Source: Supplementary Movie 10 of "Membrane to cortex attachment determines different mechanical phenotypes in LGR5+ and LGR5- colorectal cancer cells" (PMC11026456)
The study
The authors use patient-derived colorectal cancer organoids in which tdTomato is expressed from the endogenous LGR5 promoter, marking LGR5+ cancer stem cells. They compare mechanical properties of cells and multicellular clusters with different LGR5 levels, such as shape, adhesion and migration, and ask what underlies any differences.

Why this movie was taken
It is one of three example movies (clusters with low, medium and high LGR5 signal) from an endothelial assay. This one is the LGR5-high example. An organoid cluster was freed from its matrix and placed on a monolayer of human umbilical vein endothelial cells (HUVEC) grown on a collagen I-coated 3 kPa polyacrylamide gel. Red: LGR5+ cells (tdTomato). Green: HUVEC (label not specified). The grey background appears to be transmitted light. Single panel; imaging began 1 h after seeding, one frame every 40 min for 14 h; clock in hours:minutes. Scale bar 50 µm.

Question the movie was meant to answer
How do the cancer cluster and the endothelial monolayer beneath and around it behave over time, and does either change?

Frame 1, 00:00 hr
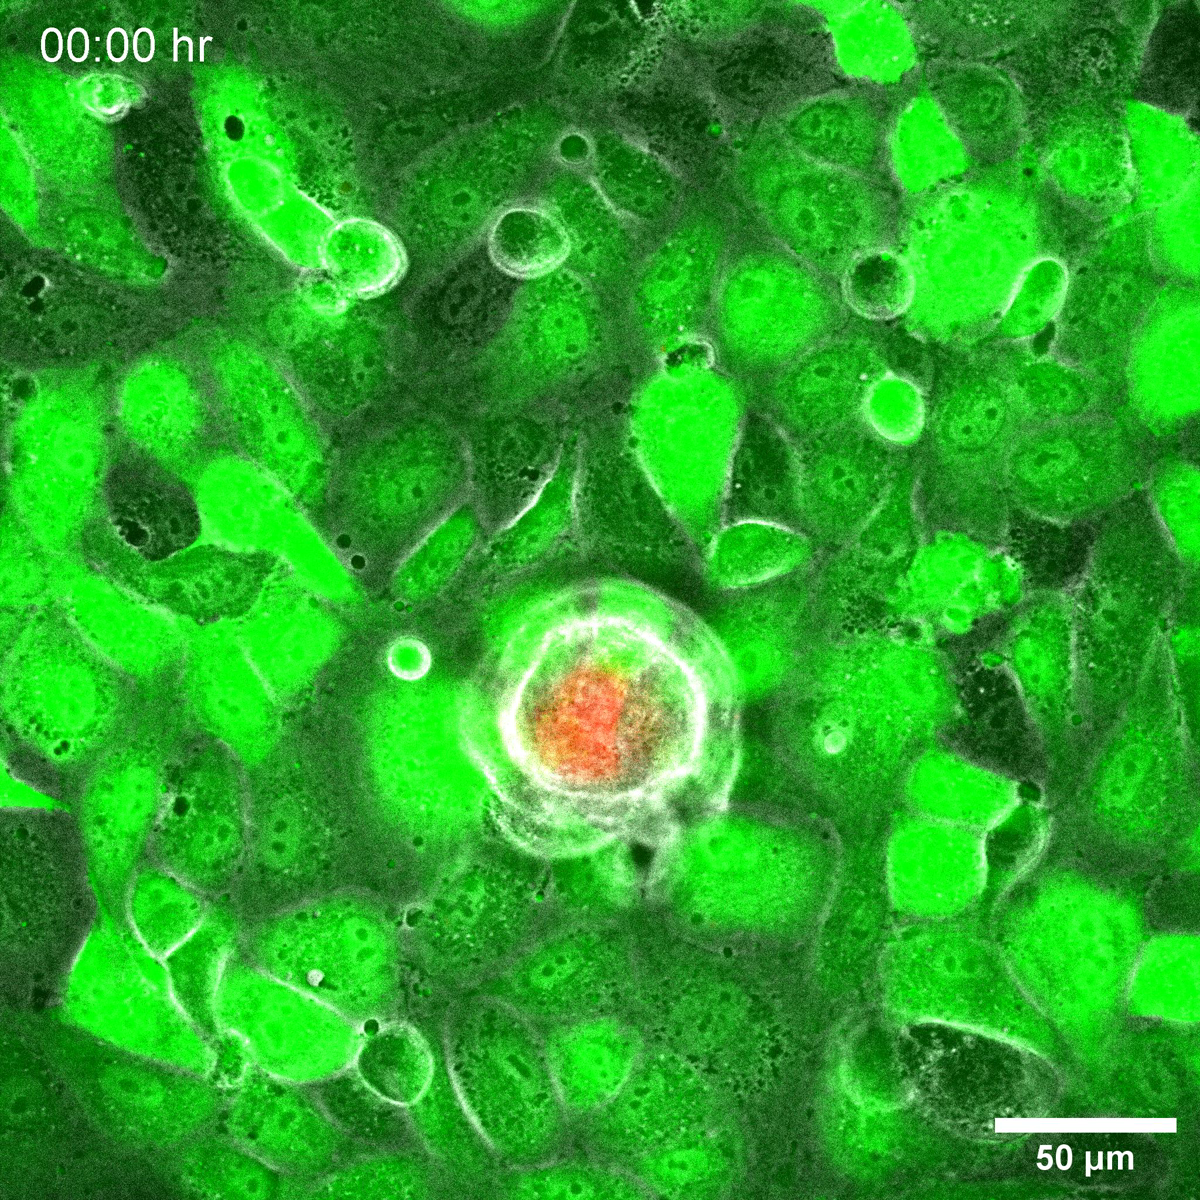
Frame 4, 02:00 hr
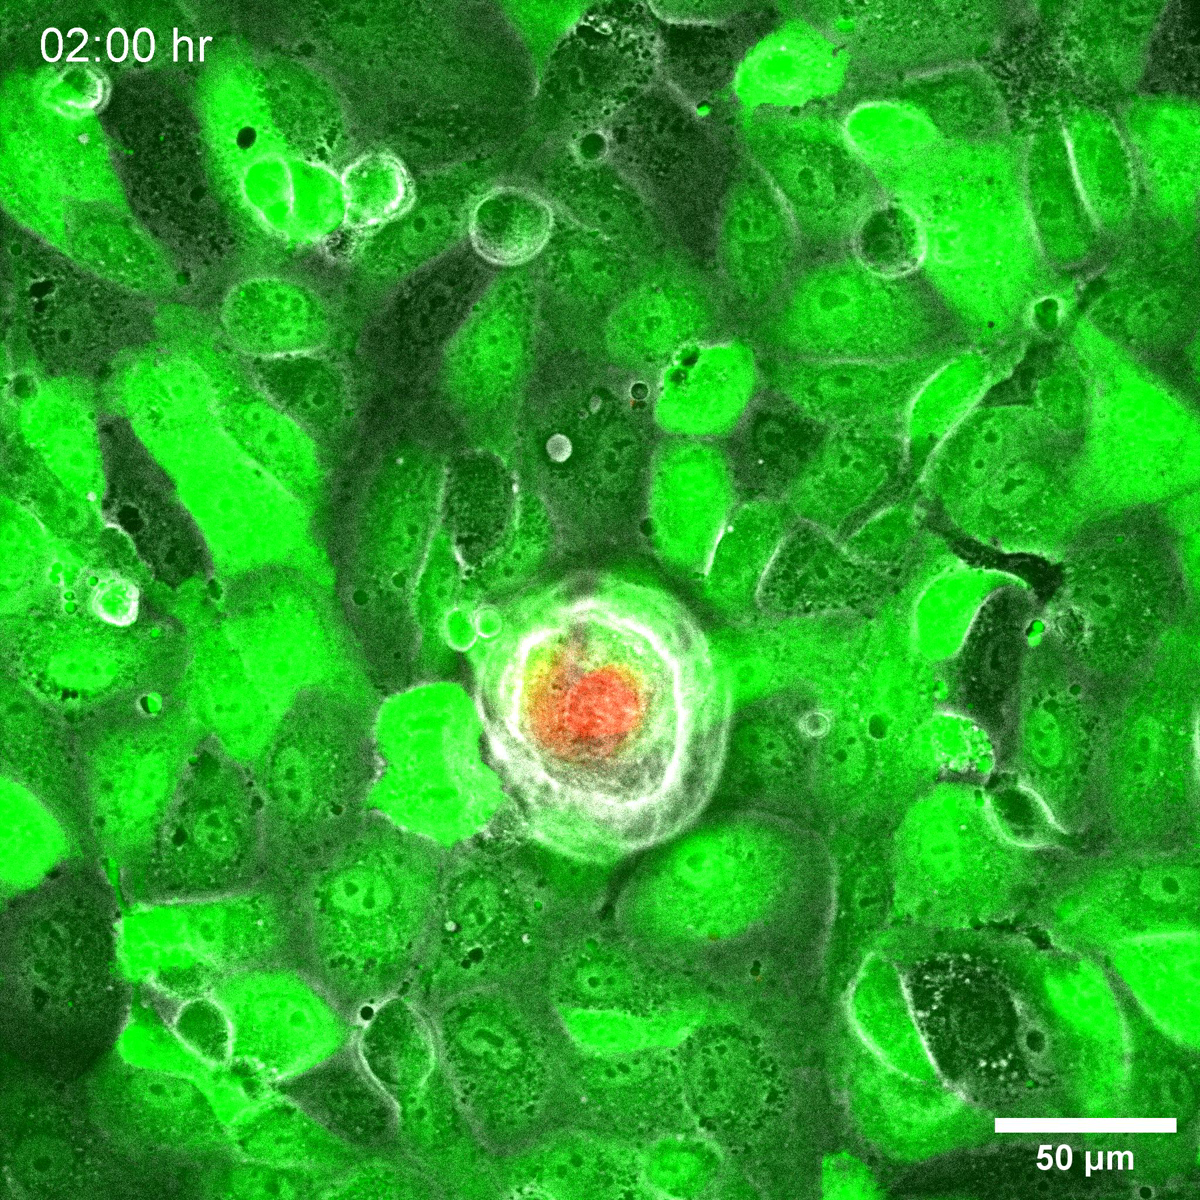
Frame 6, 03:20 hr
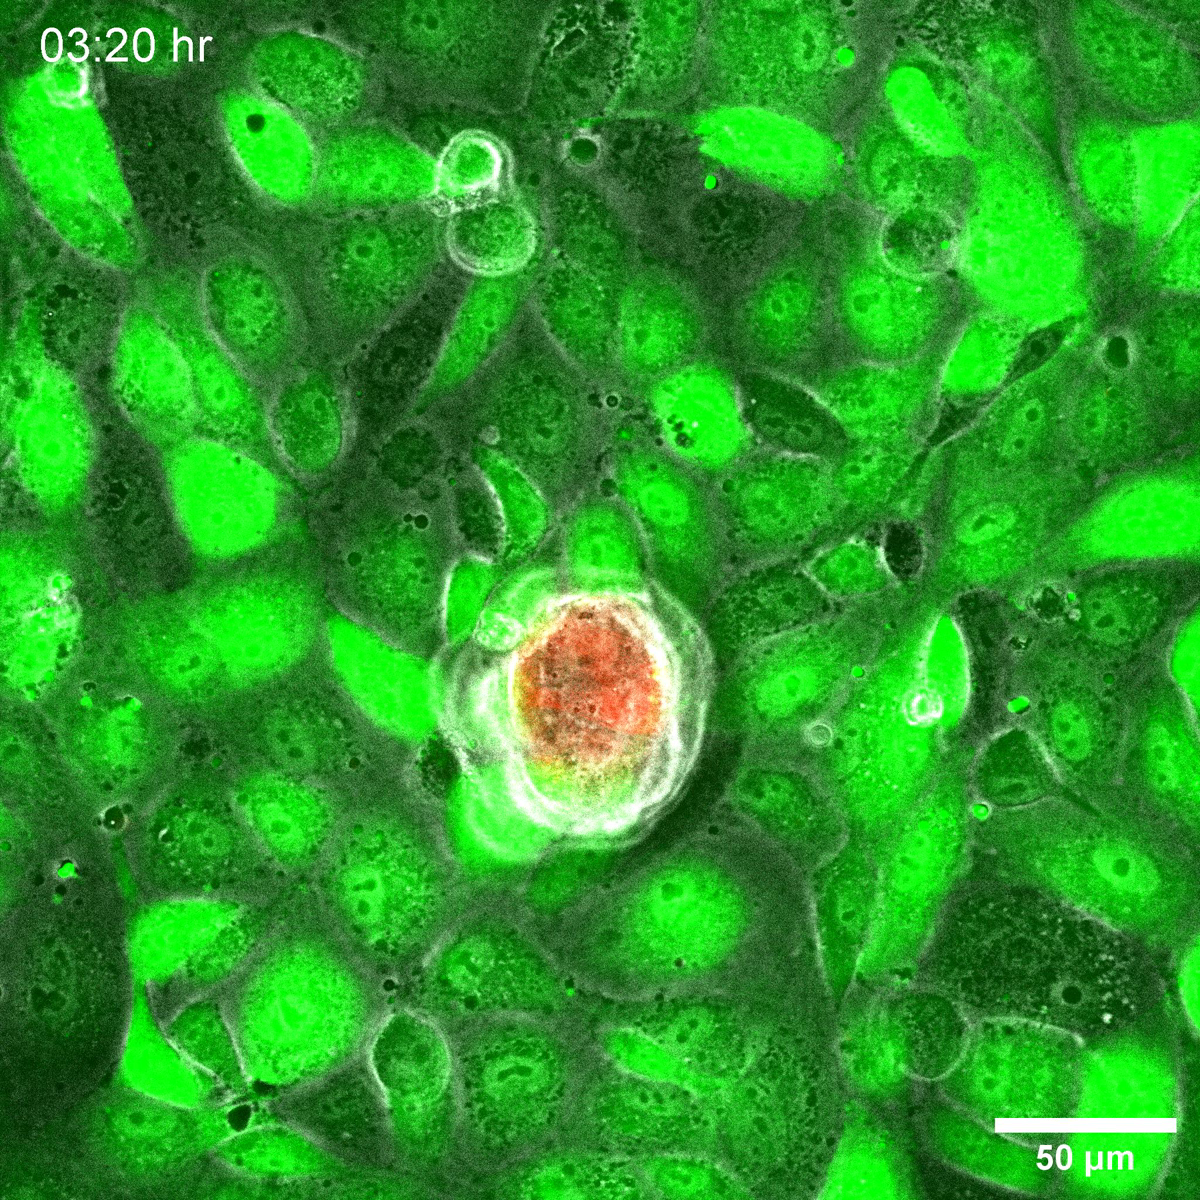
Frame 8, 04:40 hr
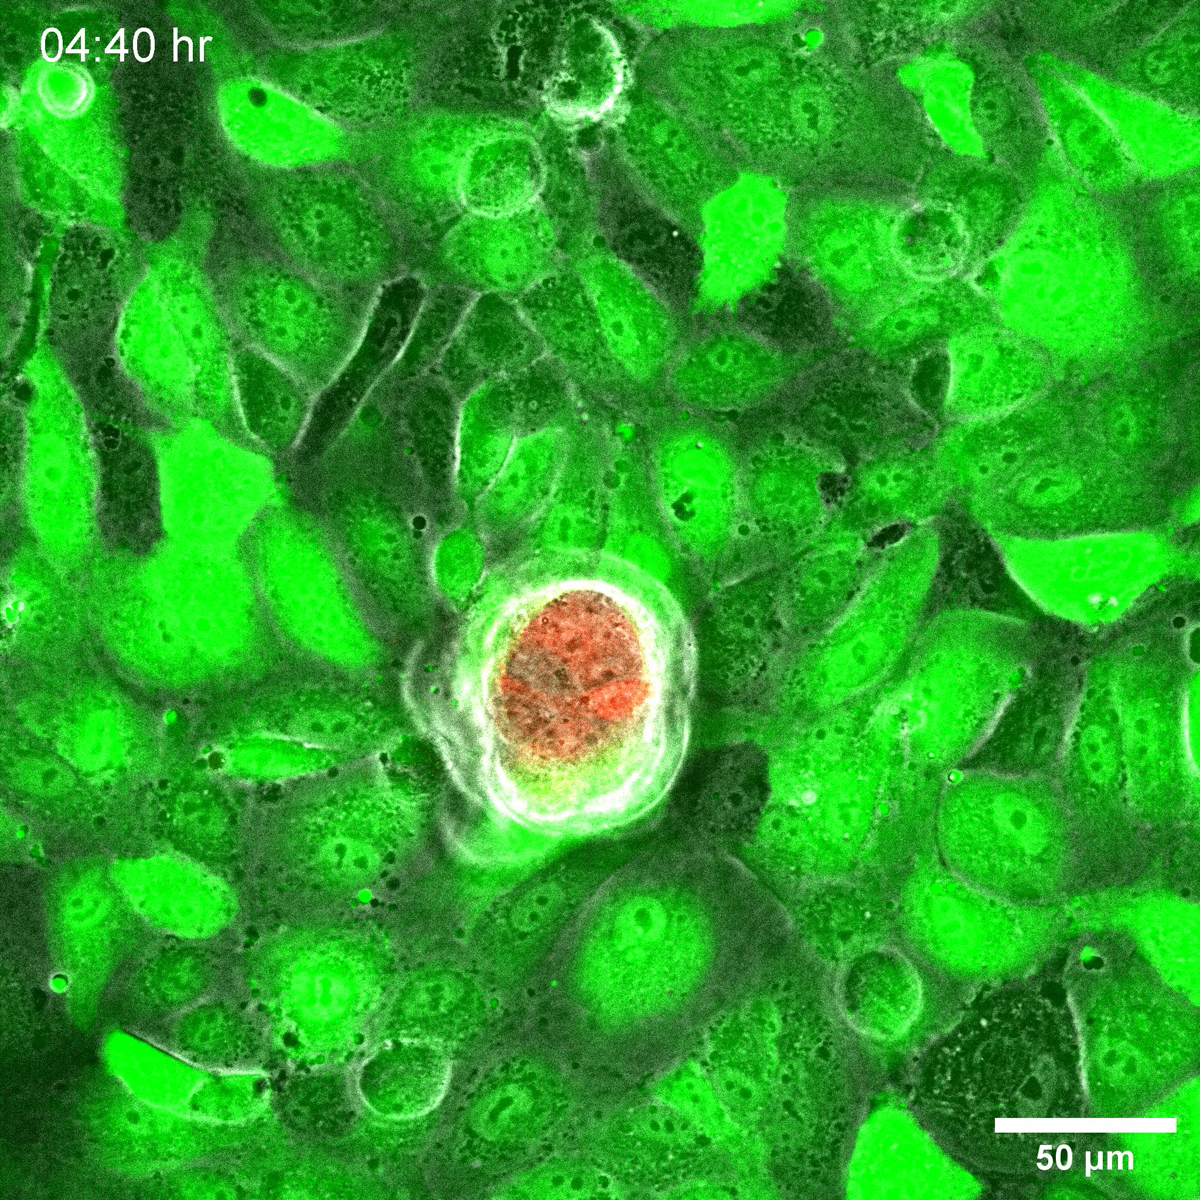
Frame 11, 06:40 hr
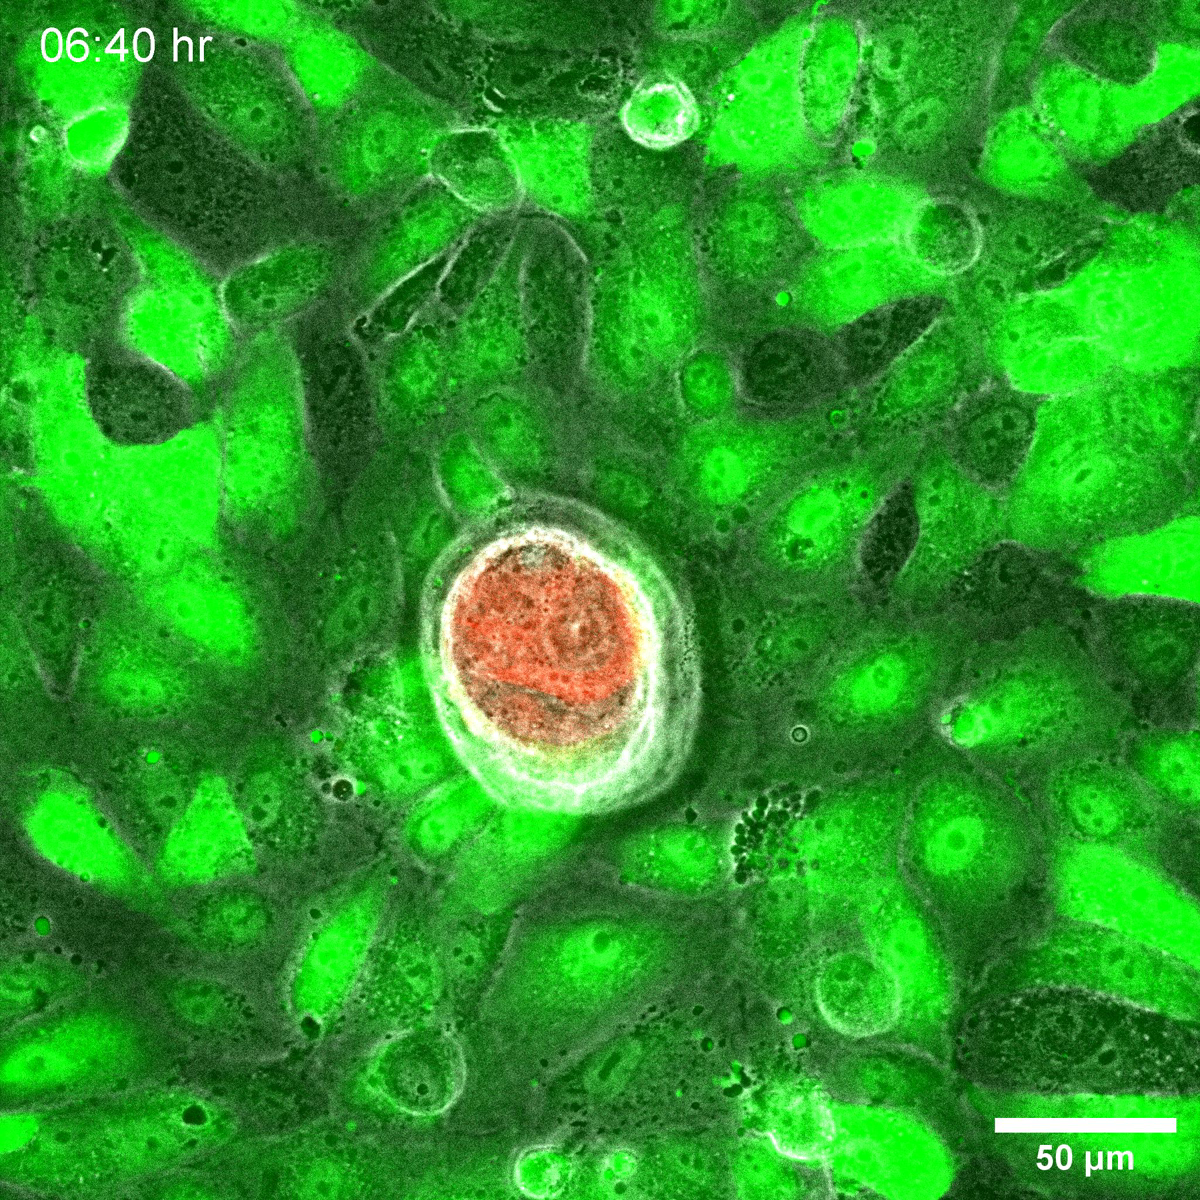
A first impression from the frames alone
A cohesive LGR5-high cluster opens the endothelium from a single hidden foothold and replaces it from the centre outward. Seen: HUVEC label lies under most of the cluster at 00:00. One patch near its centre has lost label by 02:00, and the gap widens until nearly the whole base is label-free, filled throughout by sharply focused LGR5+ cells. The outer contour grows much less and no cell disperses. Established: tumour spheroids can intercalate into or displace mesothelial and endothelial layers. Inference: adhesion to the exposed collagen or basal HUVEC surface exceeds cell-cell cohesion only at the base, so the cluster wets the substrate beneath its own overhang. This is collective intercalation rather than single-cell transmigration. How the HUVEC are removed is unresolved.

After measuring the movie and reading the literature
Tumour cluster clears the endothelium beneath itself
One cluster of cancer cells rich in a stem-cell marker, sitting on a sheet of blood-vessel cells, cleared a growing hole under itself and filled it over 14 hours, an effect the source paper already shows for this cluster and measures in many others.

What could not be tested comes first. There is one LGR5-high cluster, one focal plane and no side view, so force, collagen contact, overhang and the fate of the endothelial cells remain inferences.

The hole itself is real in that cluster. With the grey phase image subtracted from green, the label-free area grows from about 840 um2 at 03:20 to 2,250 at 08:00 and 5,060 at 14:00, about 376 um2/h. Red cells fill it and sharpen. The outline grows 1.74-fold, while its label-free share rises from 4% to 76%. The cluster stays in one piece. A lasting central hole also forms under the LGR5-medium cluster, late and smaller (24%), but not under the LGR5-low one, which leaves.

The beginning is not established. Early patches overlap poorly from frame to frame, and dim endothelial cells elsewhere make patches as large until about 04:40. A single foothold at 02:00 is therefore unproven.

'From the centre outward' needs a qualification. At 03:20 the hole lies 11 um off the cluster centre, with endothelial label remaining under the other side until about 07:20. In the fixed image its upper and left fronts then move 21-30 um while the right and lower ones stay or retreat. But the cluster moves about 25 um in the same period, and relative to the cluster every direction advances; after 10:00 growth is nearly even. Stage drift could not be measured. The medium cluster's hole starts near its centre, so the off-centre start is not repeated.

Shading of intact endothelium is unlikely: the microscope is inverted, and endothelial cells are visible under this cluster early and under the medium cluster for 8 h.

The likeliest description is collective clearance with a widening tumour base. Whether the tumour pushes or the endothelium retracts is open; colon and breast spheroids open gaps beneath themselves through an endothelial-retraction signal.

The source paper already reports the finding. Fig. 4b outlines the hole under this cluster at 8 h and Fig. 4d-f quantify holes by LGR5 level; the Discussion invokes wetting; Supplementary Fig. 2 shows the monolayer's junctions and that cluster area does not separate attached from detached clusters. Linear clearing under spheroids of constant size is published for ovarian cancer, and clearing only beneath a spheroid for Ishikawa cells. What remains is an off-centre start seen once, which is of low interest without many clusters and side views.

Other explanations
1. HUVEC retract by themselves in response to a tumour signal and the cluster settles into the space: about 35% as main driver (overlaps the description above; concerns cause). For: known for SW620 colon and MCF-7 spheroids. Against: no empty zone is seen, but 40-min sampling cannot give the order.
2. HUVEC under the cluster die or are extruded: about 15%. For: rounded bodies and debris near the rim. Against: similar debris across the field and in both other movies.
3. Label hidden by tumour, HUVEC intact: about 3%. Against: inverted imaging; HUVEC visible beneath this cluster early and on one side later and beneath the LGR5med cluster.
4. First patch is a dim HUVEC: about 40% for frames 1-4, below 5% after frame 10.
5. Tumour growth alone: insufficient; contour x1.74, gap x6 from frame 6.
6. Apparent one-sided advance is only the cluster's own displacement or stage drift: about 50%; the direction changes with the reference frame and drift could not be measured.

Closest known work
PMC11026456 (source, opened): same cluster, gap and wetting idea; lacks time course and gap position.
PMC8337086 (opened, passages; nearest other): ovarian spheroids on mesothelium, cleared space filled by spreading cancer cells, cleared area about linear in time while spheroid size stays about constant. Differs: mesothelium, cell lines, disaggregation.
PMC12110144 (opened, passages): Ishikawa spheroids cleared only the area beneath the spheroid; mesothelium.
PMC7248751 (opened, passages): SW620 colon spheroids open gaps underneath themselves in lymph and blood endothelium via 12(S)-HETE; endothelial retraction.
PMC3142797 (opened, passages): MCF-7 spheroids, gaps 'right underneath the spheroids' by centrifugal retraction rather than apoptosis.
PMC4266671 (title and opening only): uveal melanoma cells intercalate into endothelium.
Left as new: only the off-centre start and its later centring, in one cluster.

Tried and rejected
My own first reading, a one-sided advance with a pinned edge, is weakened: true in fixed image coordinates for f6-f16, but relative to the cluster all directions advance and f16-f22 is nearly even; in Movie 9 the direction varied with period and frame. Optical shading: rejected. Dim HUVEC as false gap: rejected from about frame 8, not for frames 1-6 by size alone. Background-flow correction: one software failure, then block scatter (MAD up to about 13 px) as large as the shifts, so not used. Early Movie 9 'gaps' (f3-f8, 24-41 um off-centre) look like an adjacent dim cell and were not counted. Seven title/abstract searches found no map of gap direction under a colorectal cluster; this is not proof of absence.

